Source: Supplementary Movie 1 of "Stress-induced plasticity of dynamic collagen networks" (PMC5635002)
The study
The authors embed MDA-MB-231 human breast cancer cells in 3D type-I collagen gels, image cells and matrix over time, and combine this with a computer model and mechanical tests to ask how forces from cells affect the surrounding collagen network.

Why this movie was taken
It is the bright-field view of a pair of MDA-MB-231 cells after seeding in a 3D collagen matrix. Gels in the study are 1.5 mg/ml collagen, polymerised at 37 °C for 40 min. No drug treatment is stated for this movie. It is a single grey-scale panel with no fluorescent marker; a companion movie shows a cell pair by reflection imaging, which reveals the collagen fibres (whether it is the same pair is not stated). The printed clock (h:min:s) runs from 0 to 2 h 55 min; about 352 distinct frames suggest roughly 30 s per frame. Scale bar 75 µm. The blurred dark object at the right edge is not identified in the paper.

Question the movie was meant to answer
What do the shape, position and surroundings of two neighbouring cells look like over the first hours after seeding in collagen?

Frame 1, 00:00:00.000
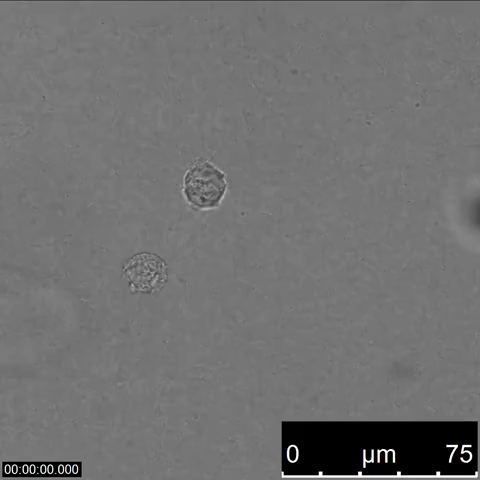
Two MDA-MB-231 cells, an invasive and mesenchymal-like breast cancer line, sit in a soft network of type-I collagen fibres. In other work, such cells grip collagen through integrins, extend actin-driven protrusions and pull with myosin II. Because collagen fibres buckle under compression and stiffen under tension, this pulling can reach far beyond the cell, drawing fibres inward and aligning them between neighbours. The experiment asks how such forces remodel the matrix; this movie supplies the cells' side, their shape, position and surroundings.

At the start both cells are still rounded, each about 17 µm across, with roughly 24 µm of matrix between their edges. Neither has a long protrusion or a clear front and rear, as expected of cells recently detached and embedded, whose cortical tension keeps them near-spherical until adhesions form. Their outlines are not perfectly smooth: the upper cell is slightly angular with a small ruffled patch on top, and the lower one is granular with an uneven lower margin. These may be small blebs or first protrusions, which one frame cannot settle. The cells' different edge contrast probably reflects focal depth. The gel shows only faint texture and no evident band joining the cells, but bright-field reveals collagen poorly, so early fibre tension cannot be excluded.

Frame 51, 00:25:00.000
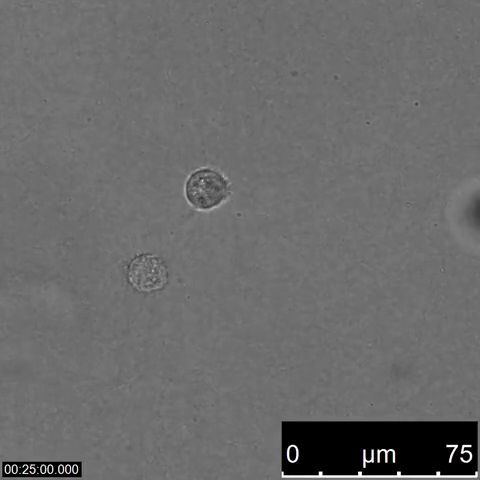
The two cells probe the collagen without committing to a direction, and the upper cell briefly pulls on it. Its ruffled top withdraws over the first minutes, a frill runs down its right side by 10 to 12 min and along its lower edge at 14 to 18 min, and this is gone by 21 min, leaving small spikes on the right flank. The lower cell ruffles at its lower left, bears spikes on both flanks at 12 min, then sends out a tuft of fingers at 14 to 17 min, roughly sideways to the line joining the cells and also lost by 21 min. The frayed shapes suggest actin spikes or ruffles more than smooth blebs.

A speck about 10 µm beyond the upper cell's edge creeps toward it by about 1 µm, then jumps nearly 2 µm further inward from 13 to 16 min, while the lower frill is fully out, and slides most of the way back by 23 min as the frill withdraws. A second speck nearer the cell twitches inward and part way back at the same time. Distant specks make no such jump. This pull and recoil is what elastic fibres would do if an attached protrusion were hauled in, probably by myosin II, and then let go. A speck beside the lower cell also moves about 1 µm toward that cell by 12 min and relaxes. The slow early creep is less certain, because distant specks also shift unevenly by up to 1 µm then.

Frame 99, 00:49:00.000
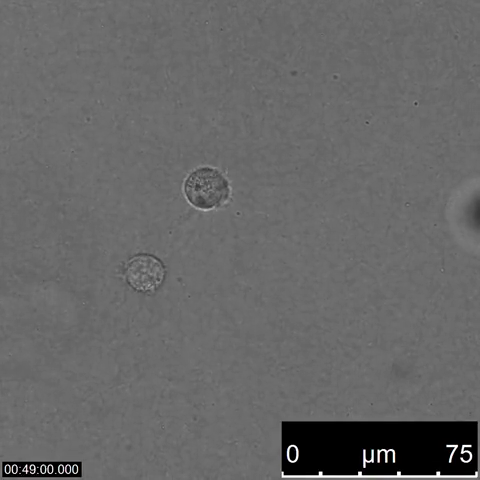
Both cells are still searching rather than spreading, but the upper cell's probing now deforms its whole body. At 29 min it draws out toward its neighbour, ending in a ragged tuft, and is nearly round again by 33 min. It forms a corner on its lower right at 37 min, frays along its left flank at 41 min, oblique to its neighbour, then returns to small ruffles on the right flank. Actin polymerisation probably drives each attempt, with cortical tension rounding the cell when adhesions fail to hold. Only one of these attempts faces the neighbour, so directed growth is not established.

The lower cell quiets to a nearly smooth outline from about 33 to 41 min, then puts out a small tuft on top and, by 49 min, fine spikes on its left flank.

Neither cell moves beyond its jitter, and the speck beside the upper cell now stays within about 0.3 µm, so the strong pull and recoil of the first 25 minutes is not repeated. A faint streak lies along the line joining the cells and stands out above the gel texture elsewhere, so some collagen there may already be aligned.

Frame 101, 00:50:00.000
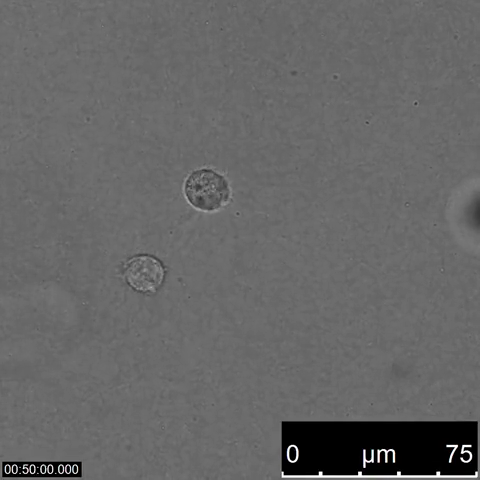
Over this single minute neither cell changes state: both stay round, and their probing continues only as small surface activity. The fine spikes on the lower cell's left flank become fewer and lie closer to the body, so they are probably being withdrawn. A small bump on its lower right margin is more distinct, perhaps a new ruffle or small bleb, but the cell's internal texture also looks different, so a slight focus change could contribute to both. The upper cell's ruffles on the right flank look a little weaker, consistent with another attempt being withdrawn.

The upper cell's body sits less than 1 µm closer to its neighbour, within its usual jitter. The specks around the pair barely move and the streaks between the cells remain faint, so this minute adds no clear evidence of matrix pulling.

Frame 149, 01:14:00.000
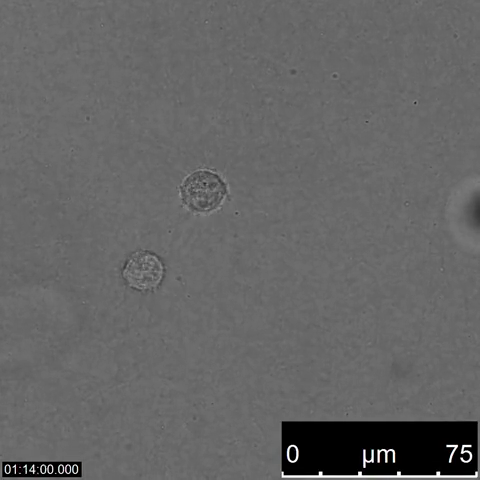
Both cells remain unpolarised, and by the end their probing is spread around the cell edge instead of concentrated in one tuft. The upper cell stretches slightly at 54 min, with a ragged top facing away from its neighbour. Its activity then moves to the far flank, and by 62 min to a frayed edge facing the neighbour. It rounds up by 66 min, pushes a blunt tuft from the far flank at 70 min, and loses that by 74 min, leaving short spikes around most of its edge. The lower cell's outward-facing spikes weaken and reappear, then a similar fringe develops over its top and lower margin from about 66 min.

These spikes are probably actin-rich, filopodia-like contacts sampling fibres in many directions, though a small focus change could exaggerate them. With no side dominating, cortical tension would keep the bodies round.

The upper cell ends 1 to 2 µm nearer its partner, but its position fluctuates between attempts. Nearby specks show no clear inward movement and the streaks stay faint, so sustained matrix pulling remains unproven.

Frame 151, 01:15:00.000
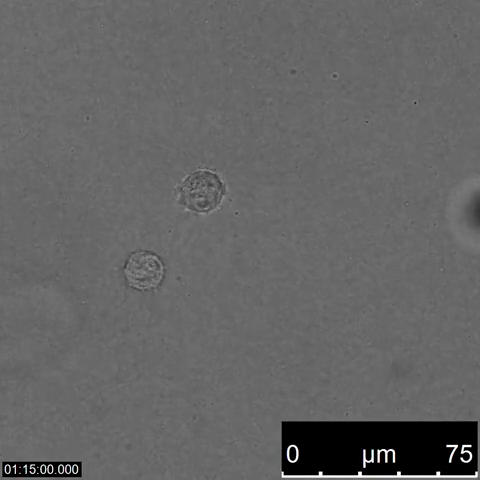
The upper cell breaks its even ring of spikes and becomes briefly lopsided. A ragged fringe bulges from its left flank, oblique to the direction of its neighbour, while the opposite edge draws in by about 1 µm. A small dark dot that touched that edge a minute ago now stands just outside it. The dot has kept its place in the gel for at least 20 minutes while the edge came and went, so it is probably debris rather than the tip of a protrusion. Actin-driven extension on one side with cortical contraction on the other would produce this pairing. The body shifts less than 1 µm toward the fringe, so this looks like another probe rather than migration, and one minute cannot show whether it will hold.

The lower cell stays round and in place, with its short spikes persisting most clearly along the lower margin.

The specks between and beside the cells do not visibly move as the upper cell shifts, so this attempt produces no detectable pull on the nearby matrix.

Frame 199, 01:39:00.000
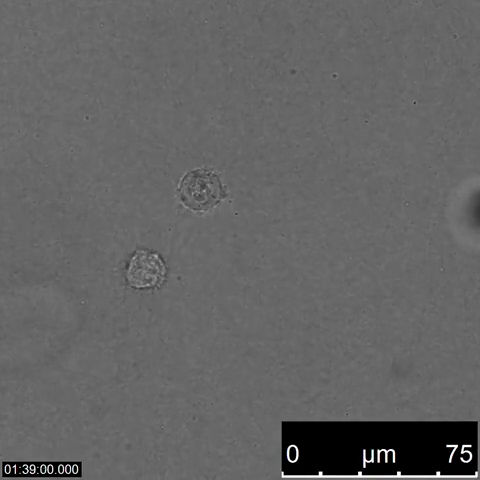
The lower cell gives up its round outline for an angular one, and the matrix between the cells begins to tighten. The lower cell bulges briefly away from its partner at 79 min, then by 95 to 99 min its sides flatten between corners, with short spikes along its top and on the right and lower flanks. Local adhesions holding parts of the edge against cortical tension could produce this shape, though uneven actin protrusion could too.

The upper cell is still cycling through probes. Its left-flank fringe is mostly withdrawn by 79 min and it is nearly smooth at 83 min. It then draws out on its lower side at 95 min, and by 99 min has rounded again with a small pointed protrusion on the right flank. The dark dot just beyond that point stayed put throughout, as debris in the gel would.

The lower cell drifts a further 0.7 µm toward its partner relative to distant specks. From 96 to 99 min a speck between the cells moves about 0.8 µm the same way, and the streak along the line joining them is more continuous. The companion reflection movie, whose cells match this pair in position and movement, shows a collagen strand at this place becoming more distinct over the same minutes. Local fibre pulling is therefore likely, though small.

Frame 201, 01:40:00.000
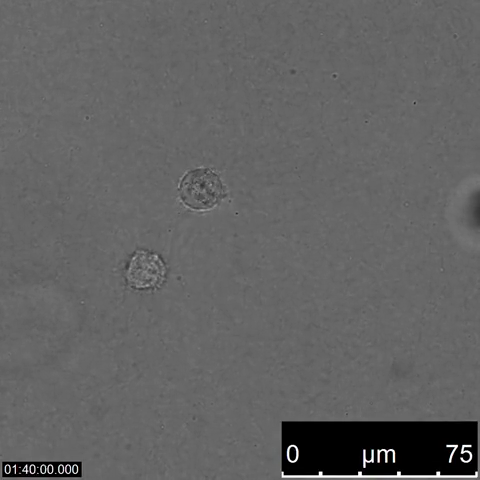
The upper cell is smoothing its outline while keeping small protrusions on its flanks, so most of its latest probing is being withdrawn. The short fringe along its left and lower edges has largely gone, leaving a cleaner rim there, as expected if cortical tension pulls in protrusions that have not adhered firmly. The pointed protrusion on the right flank and a small bump on the left are still present after a minute. They may have a brief hold on collagen, but earlier tufts also lasted this long before retracting. The granules inside the cell look rearranged, which could reflect cytoplasmic movement, although a slight focus shift could alter both this texture and the sharpness of the rim.

The lower cell keeps its angular shape and its spikes along the top and right and lower flanks, so its corners are not momentary flicker. That fits local anchorage but does not prove it.

Neither cell moves beyond its usual jitter. The speck between the cells slips back by about 0.4 µm, so part of its recent shift toward the upper cell relaxes or was tracking noise, and part remains.

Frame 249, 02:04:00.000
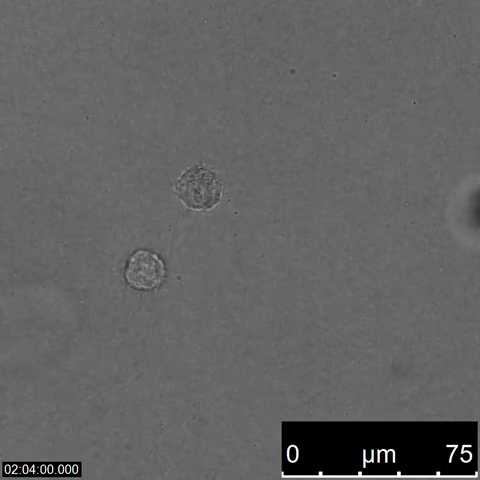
The two cells diverge: the lower cell quiets at its edge, while the upper cell keeps probing and ends with two corners. The upper cell's right-flank protrusion is gone by 104 min, so any hold on collagen was brief. The cell then ruffles over its top and right side at 108 min, roughens on its lower right by 116 min, and switches to a frayed left flank at 120 min. By 124 min it is drawn to a blunt point there and a smaller peak on top, probably from local actin growth, perhaps with new adhesions resisting cortical tension.

The lower cell loses much of its spiky fringe and gains a smoother rim, though focus may contribute. Its corners soften but its sides stay somewhat flattened, which weakens my earlier suggestion that it was steadily abandoning its round shape. Faint streaks persist beside its outward flank and could be fibres or thin protrusions.

Both bodies hold the positions, about 1.3 µm nearer each other apiece, that they had reached by 99 min. The speck between the cells keeps its shift toward the upper cell instead of springing back. The small speck beyond the upper cell moves about 0.5 µm inward near 111 min and returns. A maintained tension along the line joining the cells would explain the lasting part, but motor force itself is not visible.

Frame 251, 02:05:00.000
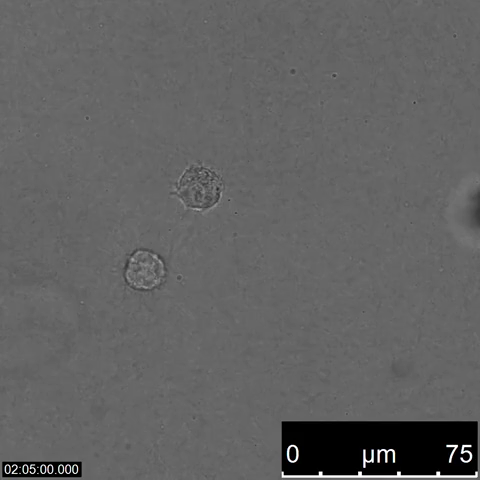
The upper cell turns the blunt point on its left flank into a finer probe. A thin spike, roughly 2 to 3 µm long, now projects from slightly lower on that flank, and the edge beneath it runs straighter to a small corner on the lower margin. A filopodium-like actin bundle growing outward would give this shape. So would a retraction fibre, left when cortical tension draws the broader bulge back from a tip still held on collagen; one minute cannot separate these. Small spikes persist on top, so the cell has not settled on one front.

The lower cell keeps its rounded, slightly flattened outline. Fine radial streaks around its lower margin and toward its neighbour are a little clearer, and could be thin protrusions or collagen fibres, but a nearby speck also sharpened, so a focus shift may explain this. Neither body travels, and the specks beside the cells stay in place, so the new spike exerts no detectable pull.

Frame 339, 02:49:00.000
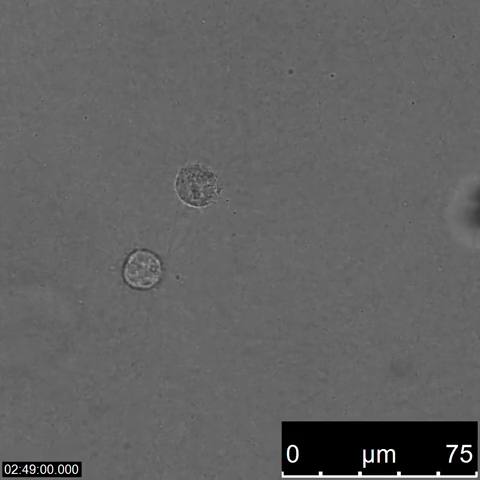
The lower cell returns to a compact, nearly round state, while the upper cell keeps probing without choosing a front. The lower cell's flattened sides round out and its rim becomes smoother, reaching a nearly round outline by about 144 min, as expected if cortical tension dominates over weak or released adhesions. Its earlier angular shape was therefore reversible, not the start of lasting spreading.

The upper cell loses its left-flank spike by 132 min, so that contact did not mature. It narrows slightly, with spikes on its lower margin, at 140 min. It then alternates: its top ruffles near 147 to 149 min, spikes ring the edge and reach the lower margin at 152 to 154 min, the top frays again by 160 min, a small tuft appears on the lower right at 164 min, and activity ends on the top and right flank, away from its partner.

The streak between the cells does not turn over with these probes. It strengthens from about 135 min, and the companion reflection movie shows a collagen strand in the same place, so it is collagen rather than a protrusion. Specks between the cells creep only 0.2 to 0.3 µm toward the upper cell, so the strand persists with little further pulling in.

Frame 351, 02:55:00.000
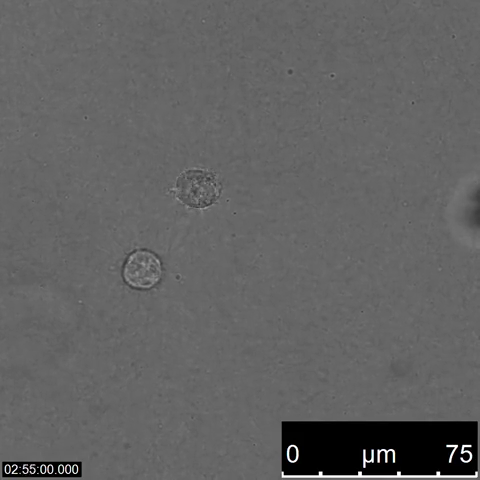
The upper cell swings its probing from the top and right flank to the left flank, oblique to its partner. The top and right fringe shrinks to short spikes from about 170 min. By 172 min a small forked tuft, roughly 2 µm long, appears on the left flank, and it is still there at 175 min. Meanwhile the top edge draws in by 1 to 2 µm, leaving the cell slightly wider than tall. Local actin growth on one flank with cortical contraction on top would explain this, though a tip held on collagen could also resist rounding. Earlier tufts on this flank were lost, so three minutes does not show firm adhesion.

The lower cell stays compact and nearly round, and nearby specks make no new inward step.

After almost three hours neither cell has elongated or crawled away, yet the matrix between them has changed. The streak along the line joining them is nearly twice as distinct as in the first ten minutes, and the specks between them have kept a shift of 0.5 to 1 µm toward the upper cell. In other work, contracting cells in collagen build aligned, dense tethers between neighbours (PMC11244807), and this faint strand is probably an early one.

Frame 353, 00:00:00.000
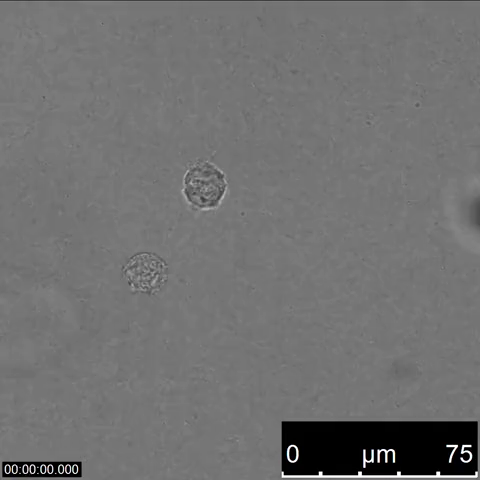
The cells have not reverted: the clock has reset to zero and the opening view has returned, so nothing biological happened across this jump. It does allow a direct comparison of the pair at seeding and after almost three hours.

Over that time both MDA-MB-231 cells stay rounded, without a stable front. Each ends about 1 µm narrower across its rim, consistent with cortical tension outcompeting weak adhesions, although focus also changes the rims. The lower cell gains a smoother edge, and the upper cell goes from slightly tall to slightly wide, reflecting shifting probes rather than spreading.

The cell centres end 2 to 3 µm closer, from about 40 to 37.5 µm, and each cell contributes about 1.3 µm relative to distant specks. The lower cell's share is hard to blame on changing shape, so the pair has been drawn together slightly, by fibre tension, by gel compaction or by slow movement. The streak between the cells is plainer than at seeding, which favours tension along collagen.

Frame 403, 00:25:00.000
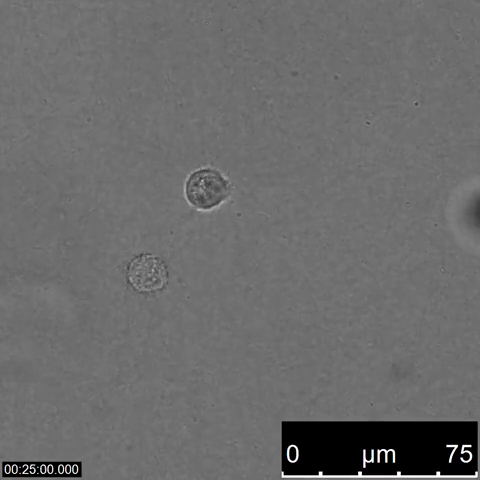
The pair is replaying its first 25 minutes of searching, since the clock has restarted and the same sequence recurs; this is not a second bout of behaviour. Both cells again push out short, ragged protrusions and withdraw them within minutes, probably actin growth that cortical tension reverses when adhesions fail.

The upper cell's activity passes from its top to its right and lower right at 12 min, then along its lower margin at 16 min. It is smooth at 21 min and ends with small spikes on the right. The lower cell bears spikes on both flanks at 12 min, then a tuft at 16 min lying roughly sideways to the line joining the cells. The search looks undirected.

The matrix answers one of these probes. While the upper cell's lower frill is out, the speck beside it is drawn in by nearly 2 µm between 13 and 16 min, and it returns as the frill is withdrawn. In other fibrous matrices, contractile cells stretch fibres that recoil when adhesions fail (PMC6414652). The same stretch and release is the likeliest reading here, on a small scale, and it implies that some probes do grip collagen before letting go.

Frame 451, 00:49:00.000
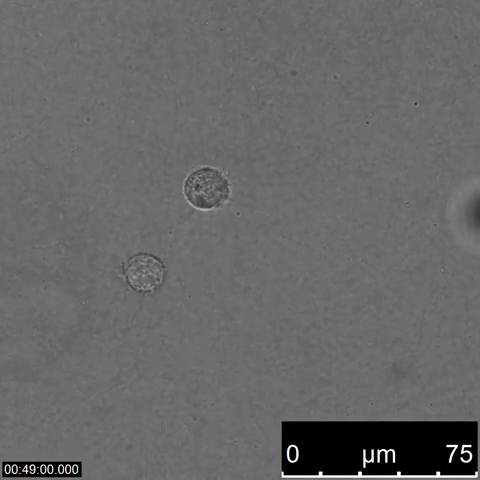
The cells are replaying the same search of the collagen from 25 to 49 min, so this is not independent evidence of repeated behaviour. It again shows the upper cell's protrusions forming and failing within minutes: a blunt tuft toward its neighbour at 29 min, a lower-right corner at 37 min, a left-flank tuft at 41 min, then ruffles on the right flank. Actin growth followed by cortical rounding probably drives this turnover.

The lower cell has spikes on its left flank at 29 min, quiets, then probes from its top at 45 min and its left flank at 49 min. Its body ends about 1 µm leftward, within jitter.

A faint streak lies below the upper cell where its 29 min tuft had reached. It could be collagen or a retraction fibre, but nearby specks show no inward pull.

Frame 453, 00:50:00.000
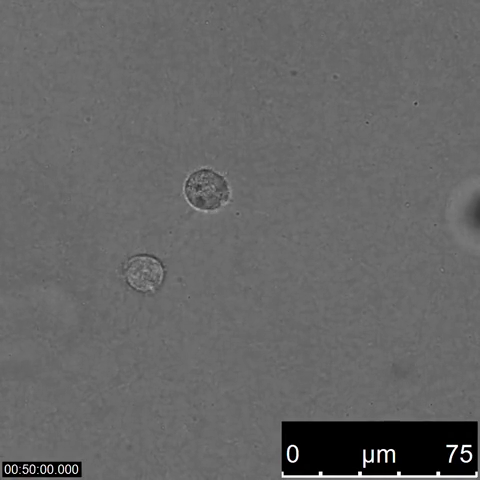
The pair is replaying the minute from 49 to 50, so this adds a second look, not new behaviour. Both cells stay round while small protrusions turn over at their edges. The lower cell's left-flank spikes fade and lie closer to the body. They are probably actin protrusions being withdrawn, although the cell's rim and granules also change, so a focus shift could hide fine spikes. A small bump or notch becomes clearer on its lower right margin, which could be a new ruffle or bleb.

The upper cell keeps short ruffles on its right side, while its body shifts by only about 0.6 µm, within jitter. The faint streak below it persists without visibly following that shift, which slightly favours collagen over a cell-attached fibre. Nearby specks show no inward pull.

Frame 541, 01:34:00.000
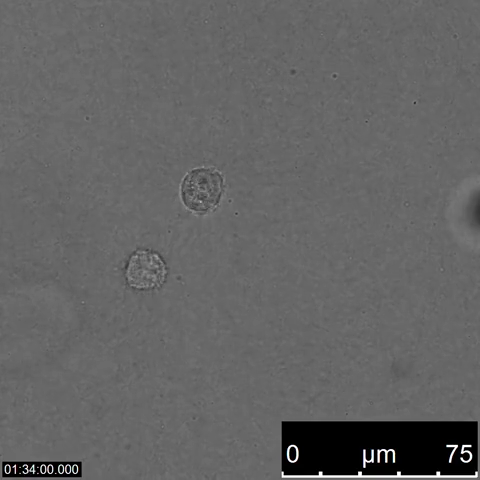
The cells are replaying their search from 50 to 94 min, so this is not independent evidence. The upper cell again fails to keep a front: a ragged top at 58 min gives way to a right-flank tuft at 72 min and a left-flank fringe at 75 min, both mostly gone by 80 min, then a left and lower fringe at 86 min, mostly withdrawn by 94 min. Local actin growth followed by cortical rounding probably drives this turnover. A dark dot beside its right flank stays fixed in the gel as the edge recedes.

The lower cell forms a left-flank corner at 72 to 74 min, spreads spikes around its edge, and becomes angular by 94 min, perhaps through brief local anchorage.

Relative to distant specks, each body ends about 1 µm nearer the other, taking their centres from about 39.6 to 37.6 µm apart, with the lower cell drifting more gradually. Shape change contributes in the upper cell. The specks between them show no matching shift by 94 min, so slow approach is visible here without a clear pull on the matrix.

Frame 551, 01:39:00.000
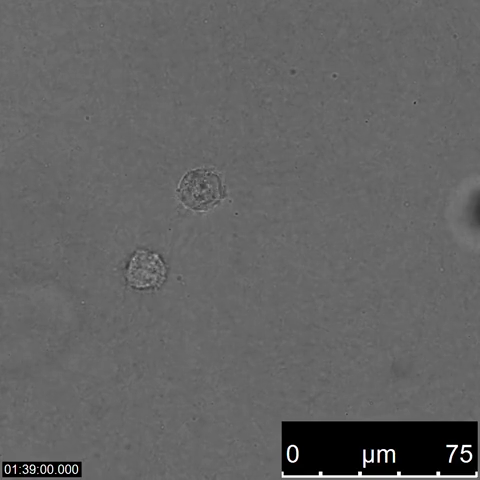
The pair is replaying 94 to 99 min, when the upper cell changes from slightly tall to slightly wide. Its lower edge draws in by about 1 µm as small projections form on both sides. A dark bump on the right edge appears by 95 to 97 min, and by 99 min a pointed protrusion occupies that flank. A smaller knob develops on the left from about 96 min. Actin growth on the flanks with cortical contraction below would explain this; adhesions could help hold the sides. The dark dot stays fixed as the protrusion approaches it, which again favours debris.

The lower cell keeps its flattened sides and short spikes, so local anchorage remains possible.

A speck between the cells shifts just under 1 µm toward the upper cell, mostly after 96 min, while the specks beside that cell stay still. The timing matches the drawing-in of the upper cell's lower edge, so local fibre pulling is likely. The streak beside this speck, where reflection imaging shows a collagen strand running from one cell to the other, could carry that pull.

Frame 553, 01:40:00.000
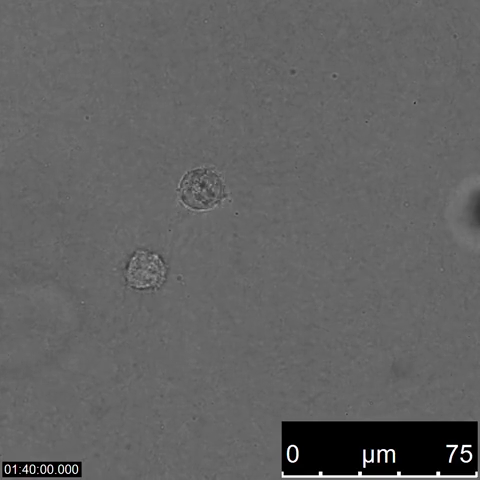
The pair is replaying 99 to 100 min, when the upper cell rounds up again but keeps small holds or probes on both flanks. Its ragged lower edge becomes smoother and draws in by less than 0.5 µm, while the flattened right side of its body fills out toward a curve. The pointed right-flank protrusion looks slimmer, and the small knob on the left flank stays in place. Cortical tension probably reshapes the body faster than it withdraws these projections, though the granules and rim also change, so a slight focus shift may contribute.

The lower cell keeps its flattened sides and the short spikes along its lower margin, which still fits brief local anchorage.

The speck between the cells slips back about 0.4 µm from its furthest point but stays nearer the upper cell than at 94 min. A peak of pull that partly relaxes would look like this, though half a micrometre is close to the limit of what one speck can show.

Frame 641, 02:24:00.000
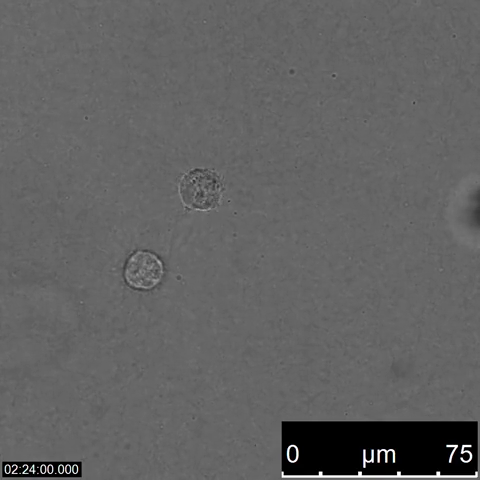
The pair is replaying 100 to 144 min, in which the lower cell rounds up while the upper cell keeps switching sides. The lower cell still carries short spikes along its lower margin at 108 to 114 min, loses most of them by about 122 to 130 min, and stays slightly polygonal at 136 min. By 144 min it is nearly round with a smooth rim. Protrusions go before the corners, as expected if adhesions release and cortical tension then rounds the body, though focus also changes the rim.

The upper cell lengthens slightly downward at 108 min, smooths by 114 min, frays on its left flank at 122 min and peaks on top at 136 min. It ends with a small tuft on its lower left, facing its neighbour, but this is one of many directions tried.

The streak between the cells becomes more distinct toward 144 min, when the lower cell is at its roundest, so the collagen strand does not depend on that cell's visible spikes. The speck between them fades but holds its shift toward the upper cell, as would be expected if the strand stays taut or the fibres have been lastingly rearranged.

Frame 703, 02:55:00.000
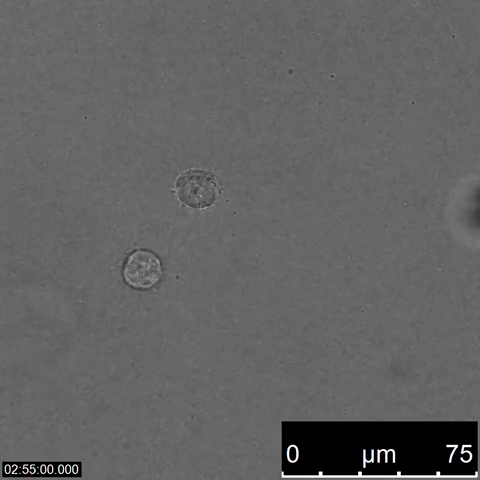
The pair is replaying 144 to 175 min, when the upper cell's probing keeps switching sides. Its top ruffles at 149 min while the lower edge is smooth, then spikes ring the cell and reach its lower margin at 154 min. The top frays again at 160 min, a small tuft appears on the lower right at 164 min, and activity returns to the top and right by 170 min. Local actin growth that fails to secure lasting adhesions could produce this alternation, although focus changes may exaggerate the smooth phases. By 175 min the cell is about 1 µm shorter and slightly wider, with a left-flank tuft, and its centre lies about 1 µm leftward of its earlier position, consistent with reshaping rather than migration.

The lower cell stays compact and in place, its right side perhaps slightly flatter. Nearby specks follow the field drift within about 0.5 µm, so no new matrix pull is resolved. The streak between the cells stays at its strongest throughout. A collagen strand that outlasts many short-lived probes is more likely a lasting rearrangement of fibres, or a steady low tension, than the work of any one protrusion.

